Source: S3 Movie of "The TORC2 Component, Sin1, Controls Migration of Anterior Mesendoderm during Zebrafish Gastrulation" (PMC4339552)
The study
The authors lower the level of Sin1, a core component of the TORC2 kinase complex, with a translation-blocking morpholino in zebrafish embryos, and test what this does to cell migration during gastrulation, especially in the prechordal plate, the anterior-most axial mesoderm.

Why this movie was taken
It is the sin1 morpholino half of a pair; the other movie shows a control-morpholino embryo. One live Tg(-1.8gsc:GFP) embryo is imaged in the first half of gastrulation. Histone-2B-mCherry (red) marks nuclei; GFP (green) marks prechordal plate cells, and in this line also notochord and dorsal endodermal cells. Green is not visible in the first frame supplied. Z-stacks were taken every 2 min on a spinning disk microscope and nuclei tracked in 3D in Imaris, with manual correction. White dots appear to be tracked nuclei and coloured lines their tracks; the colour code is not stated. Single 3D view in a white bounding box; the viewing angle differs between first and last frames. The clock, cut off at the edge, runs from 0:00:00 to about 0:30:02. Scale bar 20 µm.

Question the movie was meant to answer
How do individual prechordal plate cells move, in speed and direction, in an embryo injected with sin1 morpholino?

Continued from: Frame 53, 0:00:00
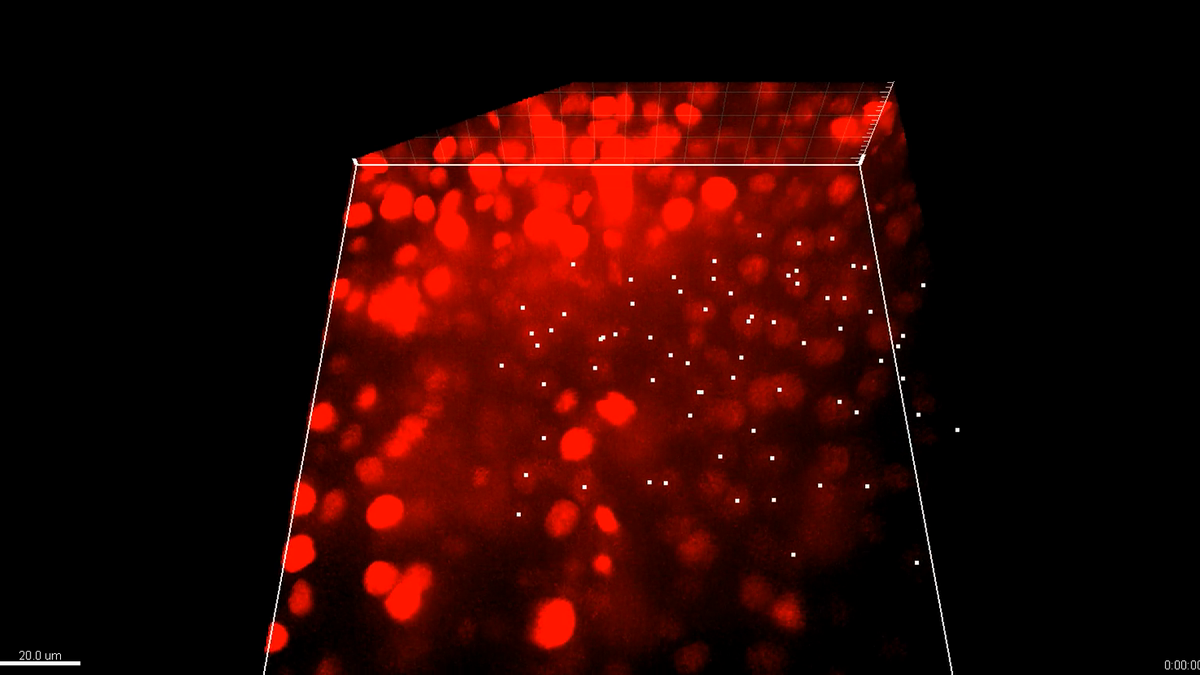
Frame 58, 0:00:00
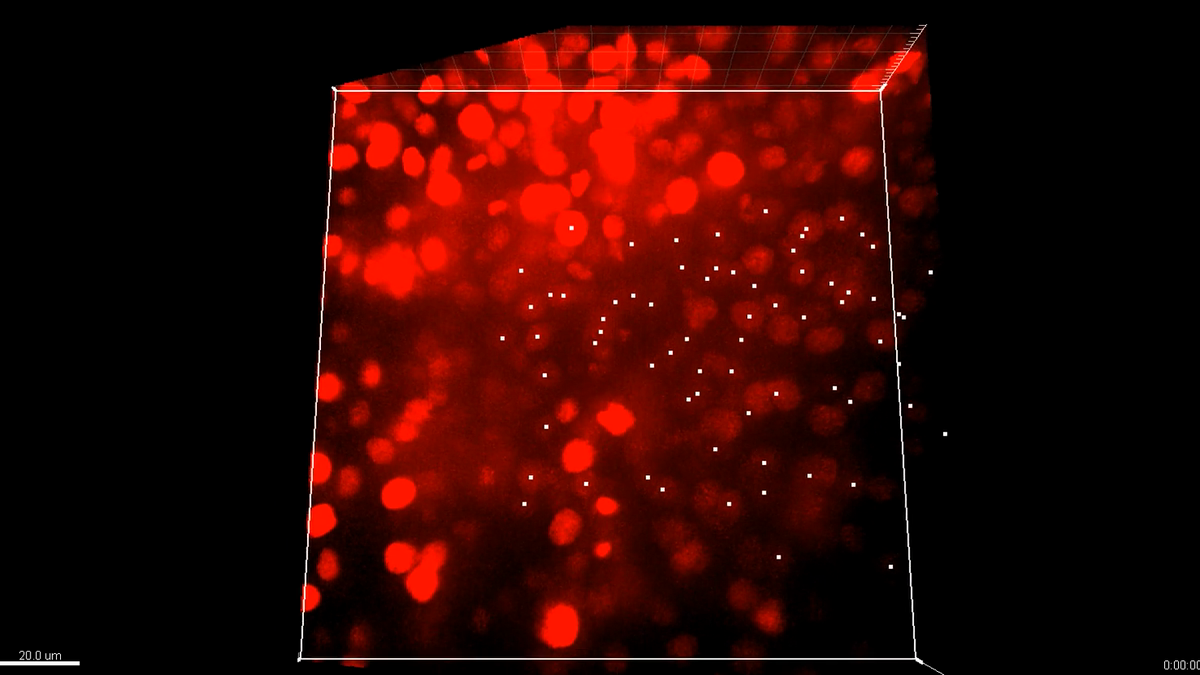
The sin1-morphant embryo is still at its first time point: the clock reads 0:00:00 and no tracks have grown, so its cells again show no migration while the view tilts further open.

One tracked mark, clear of the crowded bright cells before, slides steadily onto the centre of a round H2B-mCherry nucleus. A mark belonging to that nucleus should have stayed on it at every angle, so this is probably another cell at a different depth, perhaps the one whose mark lay over a bright nucleus at the start. A close pair of tracked marks opens into a short row with a third, again showing several tiers of cells rather than dispersal.

The round nucleus also stands out more clearly from its larger neighbour, so some of the apparent crowding was overlap, not tight adhesion or division. gsc:GFP is still not visible, leaving prechordal plate identity and the effect of Sin1 loss untested.

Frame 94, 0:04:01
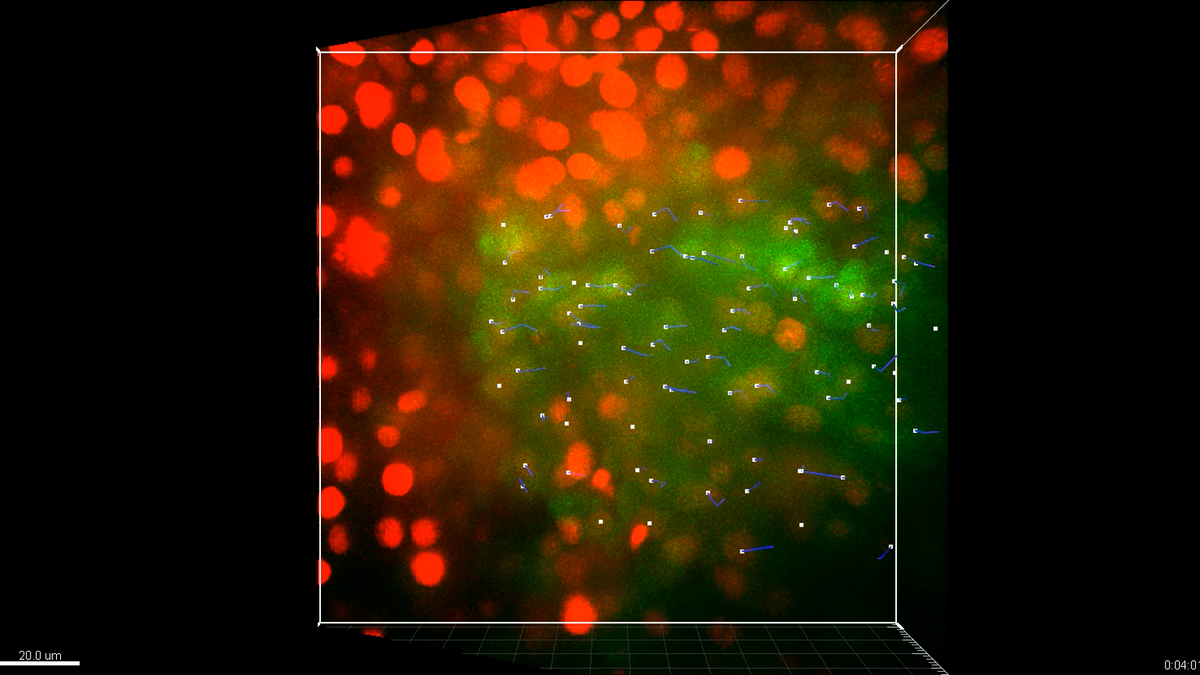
The sin1-morphant cells are now migrating. Over 4 min most tracked cells acquire short tails pointing back into the gsc:GFP domain, so they share a heading toward its GFP-negative edge, probably the animal pole. The longer tracks run roughly 6–10 µm in projection, about 1.5–2.5 µm/min. Progress is uneven: some paths bend, some cells hardly move, and one near the front makes most of its displacement in the first 2 min and then nearly stops. Such stop-and-go could reflect protrusion cycles or jostling by neighbours, but the membranes are not labelled.

gsc:GFP appeared while the clock still read zero, so it reflects the display, not new expression. Many tracked cells lie within it, some around dim nuclei, supporting prechordal plate identity, though notochord and endoderm remain possible. The mark over the round bright nucleus moves off it, confirming a separate cell.

Sin1 knockdown has therefore not abolished movement or shared direction, but two steps without the control cannot reveal a partial defect.

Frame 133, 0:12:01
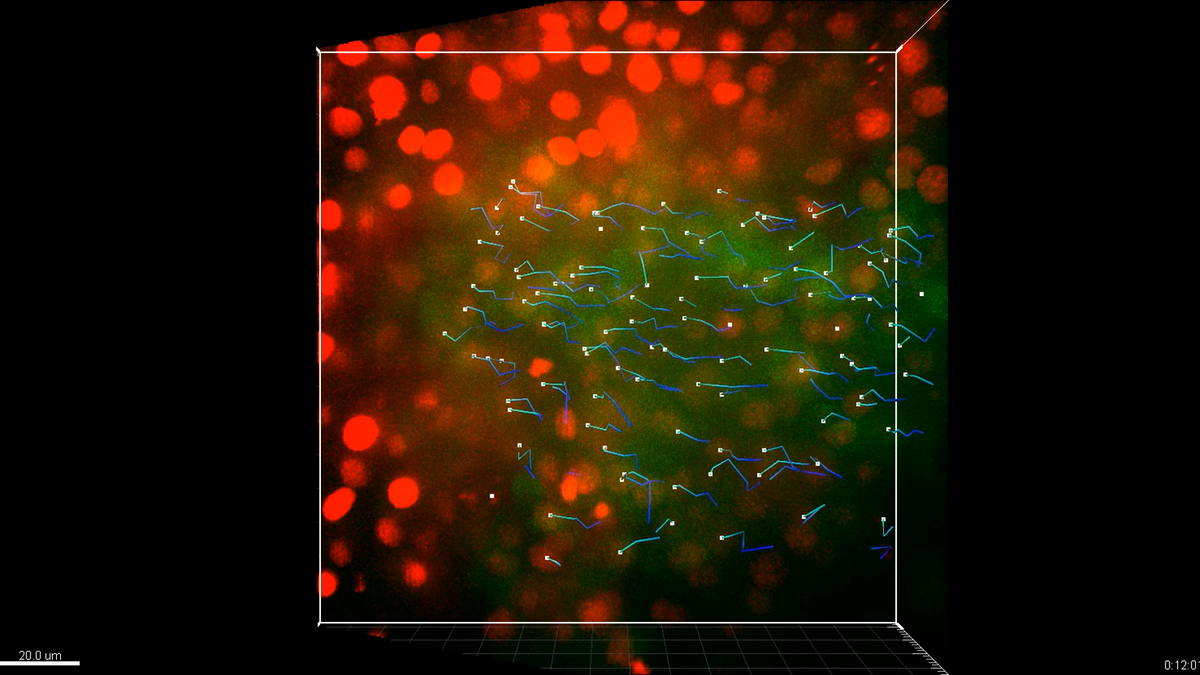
The sin1-morphant cells keep advancing together. By 12 min many paths in the centre of the group run nearly parallel, the longer ones spanning about 15–20 µm end to end in projection, roughly 1.2–1.6 µm/min; the typical cell covers about 10 µm in these 8 min. The faster steps I noted earlier are therefore not sustained. Most cells zigzag around the shared heading, so orientation is partly preserved.

This is not simple drift. The bright H2B-mCherry nuclei ahead of the group, taken together, shift about 2–3 µm the opposite way, toward it. They may be overlying epiblast: in other zebrafish work, cells near the animal pole move toward the approaching mesendoderm, probably pulled by its front cells (PMC12227548).

Cells on the lower flank, where gsc:GFP is weak, wander somewhat more. Looser contacts or a different identity could explain this. A few abrupt sideways steps of up to about 10 µm in 2 min may be linking errors. gsc:GFP dims broadly and H2B-mCherry dims with it, so bleaching is more likely than lost expression. Whether Sin1 loss slowed or disordered migration still needs the control.

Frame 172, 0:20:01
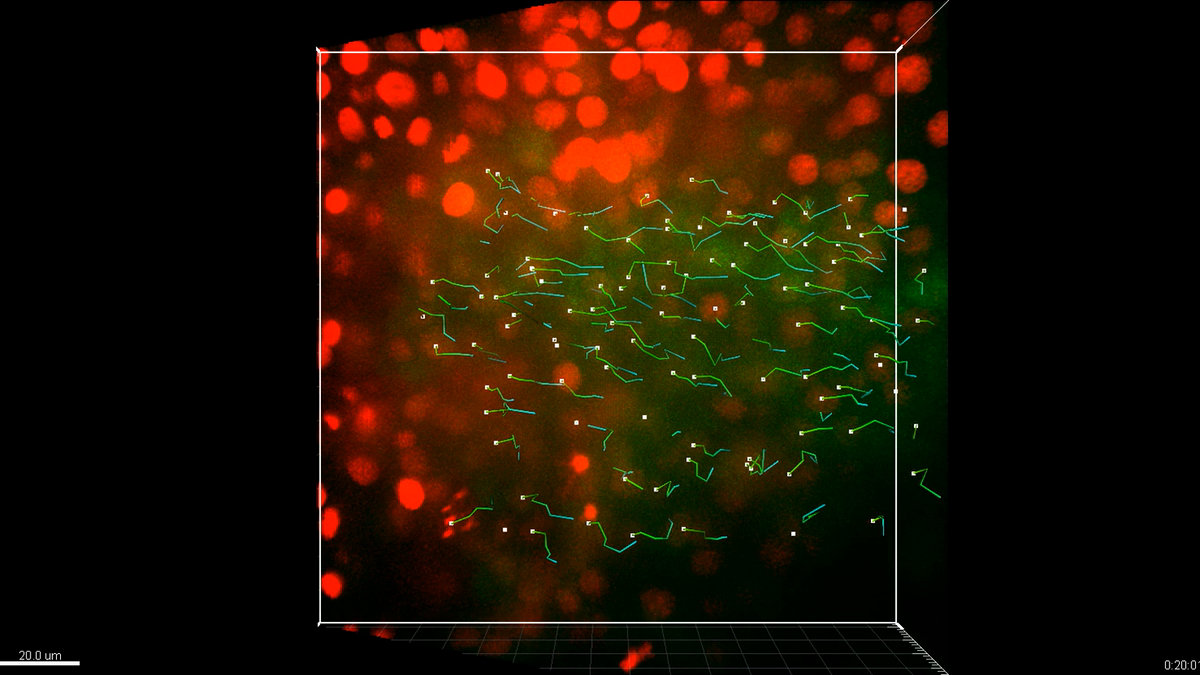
The sin1-morphant cells keep advancing as a loose stream. Several at the front of its centre gain about 10 µm in 8 min, roughly 1.2 µm/min in projection, but the typical cell covers only about 8 µm, slightly less than in the previous 8 min. The foremost gains only about 6–7 µm, with a sharp detour. The oldest track segments now drop away, so shorter tails do not mean slowing.

Central tracks stay the best aligned, whereas cells on both flanks advance less and many on the lower flank trace short, hooked paths. Directional cues therefore still act on most cells, and local differences in traction, contacts or identity could explain the stragglers.

One bright H2B-mCherry nucleus beside the front moves about 5 µm, mostly across the stream's heading and toward it, as converging epiblast might. Another turns compact and ragged by 20 min, possibly entering mitosis. At the lower front, fragmented chromatin appears from about 14 min and stays as separate bodies, suggesting a dying cell, though abnormal mitosis is possible. A tracking mark rides among the fragments from 14 to 20 min, so that track probably follows this cell rather than a healthy migrating one. gsc:GFP fades further, and any Sin1-dependent deficit still needs the control.

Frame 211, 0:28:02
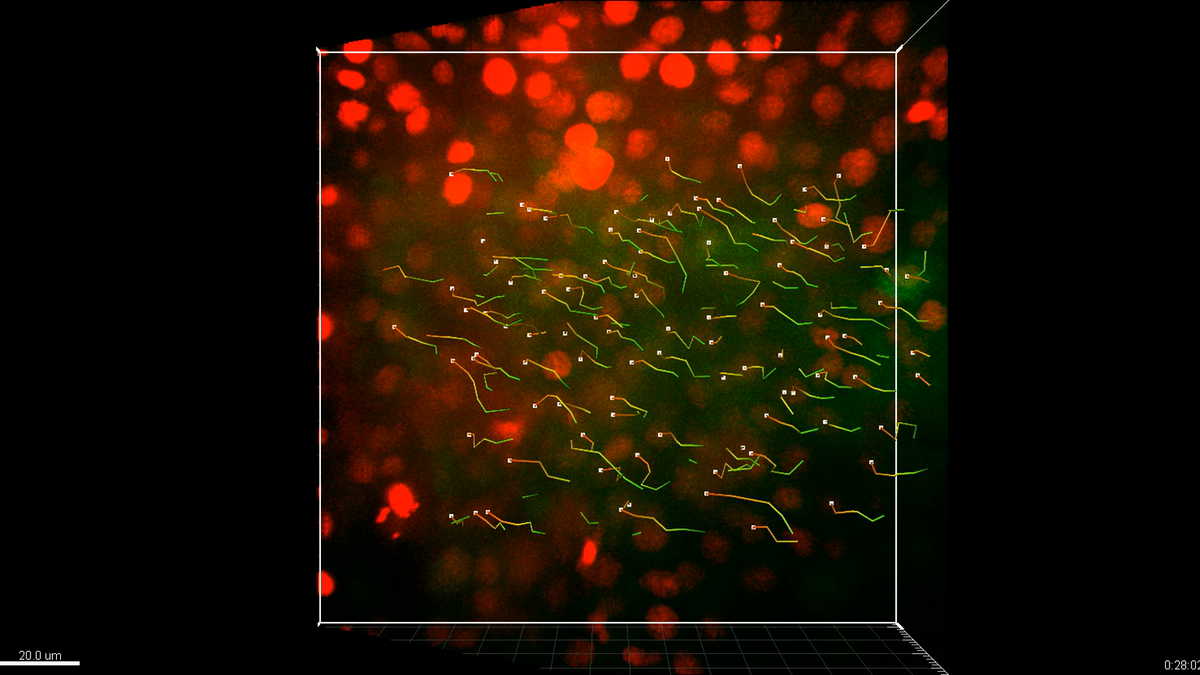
The sin1-morphant cells keep streaming forward at a similar but uneven pace. The typical cell advances about 10 µm over these 8 min (roughly 1.3 µm/min in projection). Near the front, individual cells pause for a step, for example between 24 and 26 min, and then move on. The recent paths slant toward one side, but they do so together: upper flank, centre and lower flank all run about 20–25° off the heading they had at the start, and steps are better aligned than in the previous 8 min. The stream has therefore turned as a group, in projection, rather than lost its shared heading.

My picture of the gsc:GFP-weak lower flank as mostly stragglers was too broad. Several cells there now run forward, one covering about 24 µm, near 3 µm/min, if its links are correct. Low persistence in this region therefore probably reflects changing traction or contacts rather than a fixed inability to migrate.

The fragmented H2B-mCherry chromatin persists as several round bodies, now without its tracking mark, favouring apoptosis over mitosis, and ends against a neighbouring nucleus; engulfment is possible but unproven without membranes. The ragged nucleus near the front stays compact, with no clear pair of daughters, so mitosis remains unconfirmed. The control is still needed to attribute these variations to Sin1 loss.

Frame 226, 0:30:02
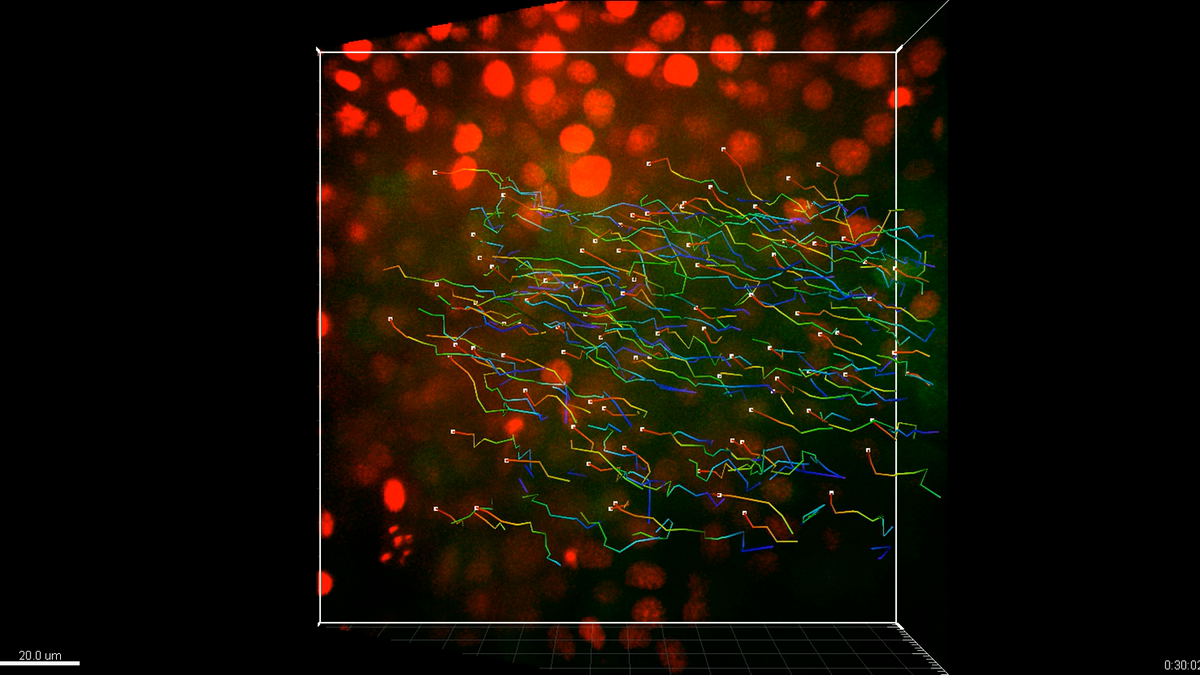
The sin1-morphant cells take their largest and best-aligned step of the sequence, then the full 30 min of tracks reappears, which is restored history rather than a burst of movement. In these 2 min nearly every tracked cell moves forward, on average by about 3 µm, while the bright H2B-mCherry nuclei ahead hardly shift, so drift does not explain it. The shared slant persists across the centre and both flanks, so it looks like a turn of the whole stream rather than cells being pushed outward from one edge. Most paths are zigzag but roughly parallel, so whatever orients the cells still acts with Sin1 lowered.

Speed still varies between cells: several move 4–5 µm, while the foremost gains only about 2 µm. The fast lower-flank cell steps back about 3–4 µm, so my estimate of 3 µm/min should not be read as sustained migration.

The fragmented H2B-mCherry chromatin now lies clear of the nucleus it touched, as about half a dozen small bodies, favouring apoptosis and weakening my engulfment suggestion.

Sin1 knockdown thus leaves directed migration possible; whether it is slower or less persistent requires the control's 3D tracks.

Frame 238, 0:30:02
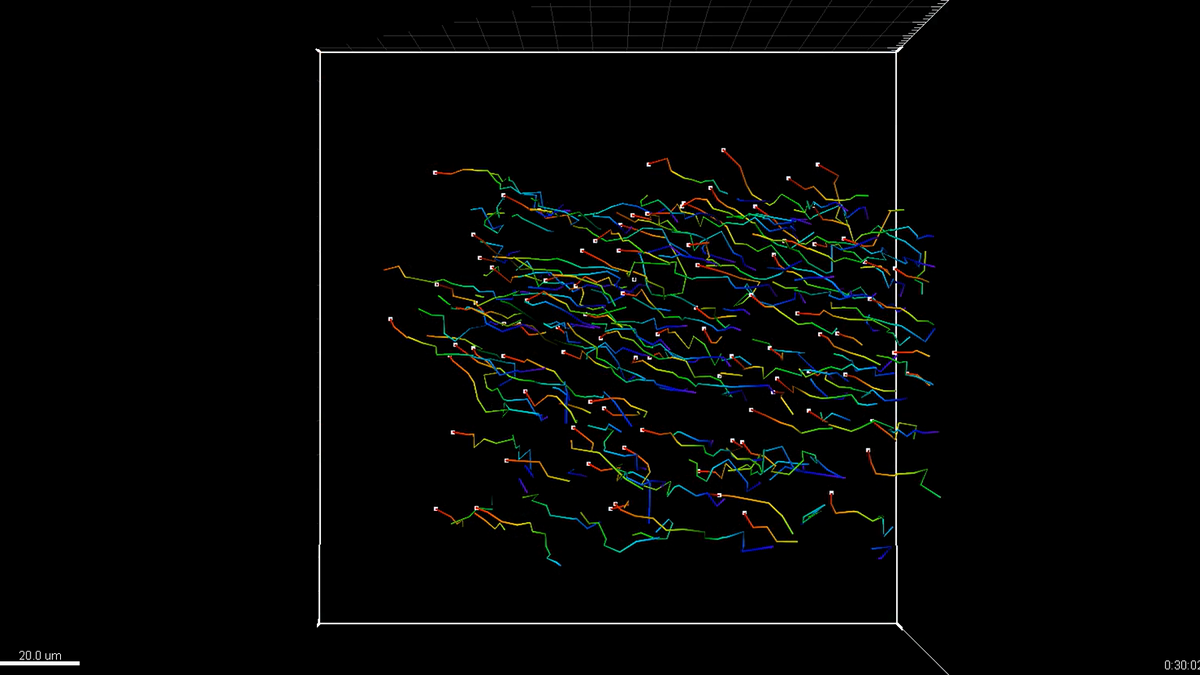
The sin1-morphant cells have not moved further: the clock stays at 0:30:02, and the labelled tissue has been hidden to leave the tracks. The loss of H2B-mCherry and gsc:GFP is therefore not cell loss or reporter decay.

On their own, the paths show how widely the cells share a heading. Their colour follows time, each 2 min step having its own shade, and across most of the field the latest end points forward. One front-flank path spans roughly 35 µm in projection, about 1.2 µm/min if it covers the full 30 min, and the typical net speed of cells tracked for at least 10 min is the same. Their net displacement is only about four fifths of the path travelled. Repeated small zigzags suggest that cells regain their heading after deflections. Single zebrafish mesendoderm cells alternate directed runs with reorienting tumbles (PMC5010735), so some zigzag may be normal.

Several paths, including the foremost, stop at an earlier colour without a current mark. They were probably lost or broken in tracking, or passed out of the displayed volume, so short length alone, which I earlier read as straggling, is not proof of slow cells. Any Sin1-dependent deficit still needs the control.

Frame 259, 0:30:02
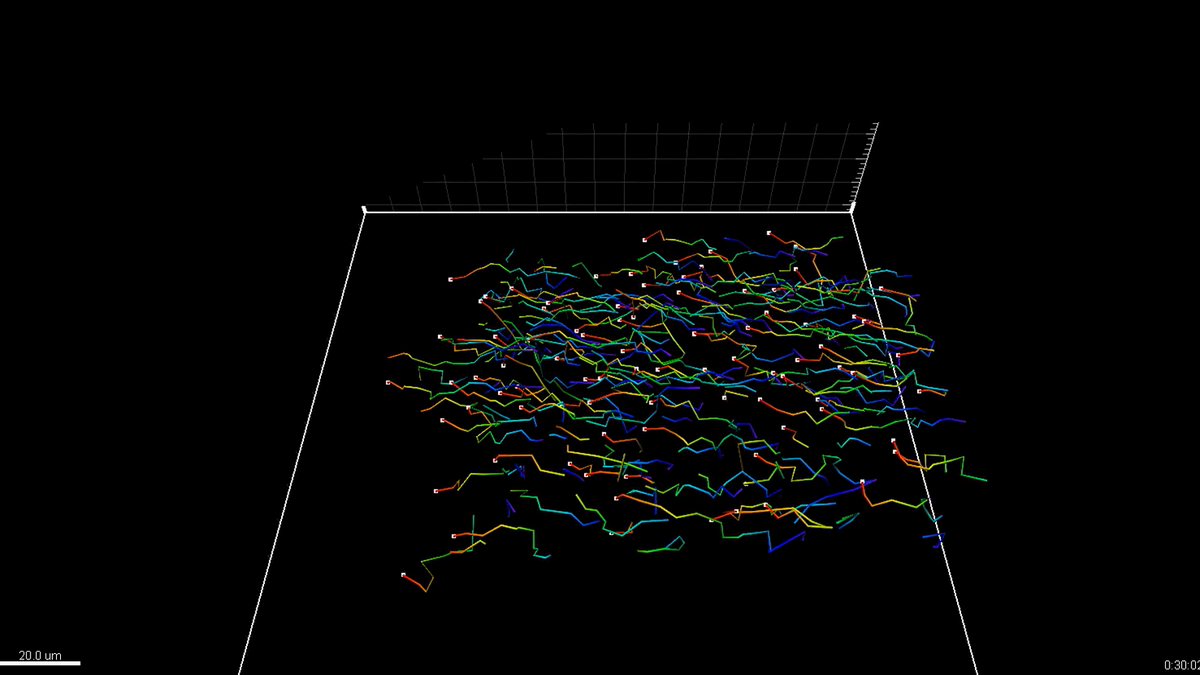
The sin1-morphant cells have not moved further: the clock stays at 0:30:02, and only the viewing angle on the completed tracks changes. The new angle strengthens the case for a shared direction in depth as well, because most central paths keep their length and lie even closer to parallel. Whatever orients these cells therefore probably acts through several tiers of the group, and not just in one plane.

The shared slant of the paths falls from about 15° to 7°, more than the flattening of the field alone would give (about 11–12°). Part of the apparent turn of the stream is therefore movement in depth rather than to one side, and two neighbouring endpoints near the front that reverse their order also lie at different depths. Conversely, a lower-front path that looked fairly straight now shows a sharp terminal hook. That cell may have turned in depth, though poorer localisation along that axis could also produce a hook.

Projected speeds and straightness can therefore mislead for single cells, and any Sin1-dependent deficit still needs 3D comparison with the control.

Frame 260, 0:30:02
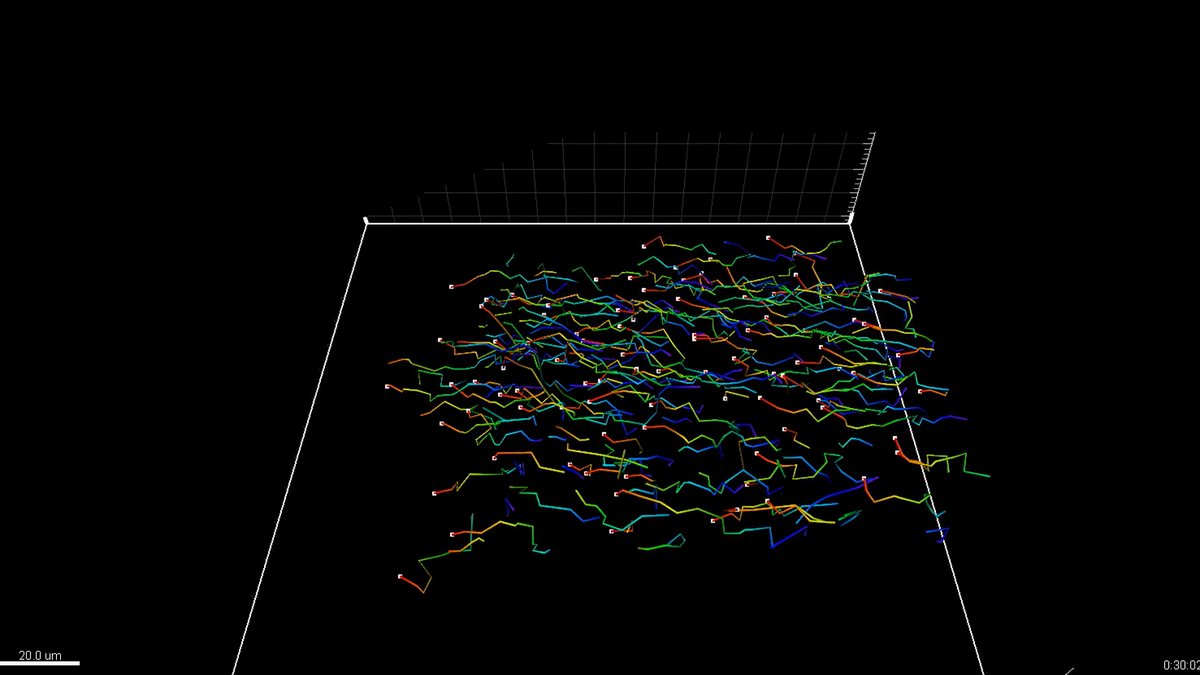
The sin1-morphant cells have not migrated further: the clock stays at 0:30:02, and the completed tracks only tilt slightly. Most central paths keep their length and remain parallel, which again suggests that the shared heading extends through the depth of the group.

One endpoint in the middle of the field opens into two, and both have nearly matching final steps. These could be two cells at different depths moving in step, as cohesive neighbours would. They could equally be one nucleus, stretched along depth and tracked twice, so the pair is weak evidence of coordination. A steep excursion in one central path shortens by only about 5%, barely more than the field's 3%, so this small tilt cannot show whether the cell moved sideways, changed tiers or was wrongly linked.

Some of the zigzag I read as deflection and recovery may therefore be tracking noise. The group's heading is the firmer result, and the control is still needed to judge Sin1's effect on persistence.

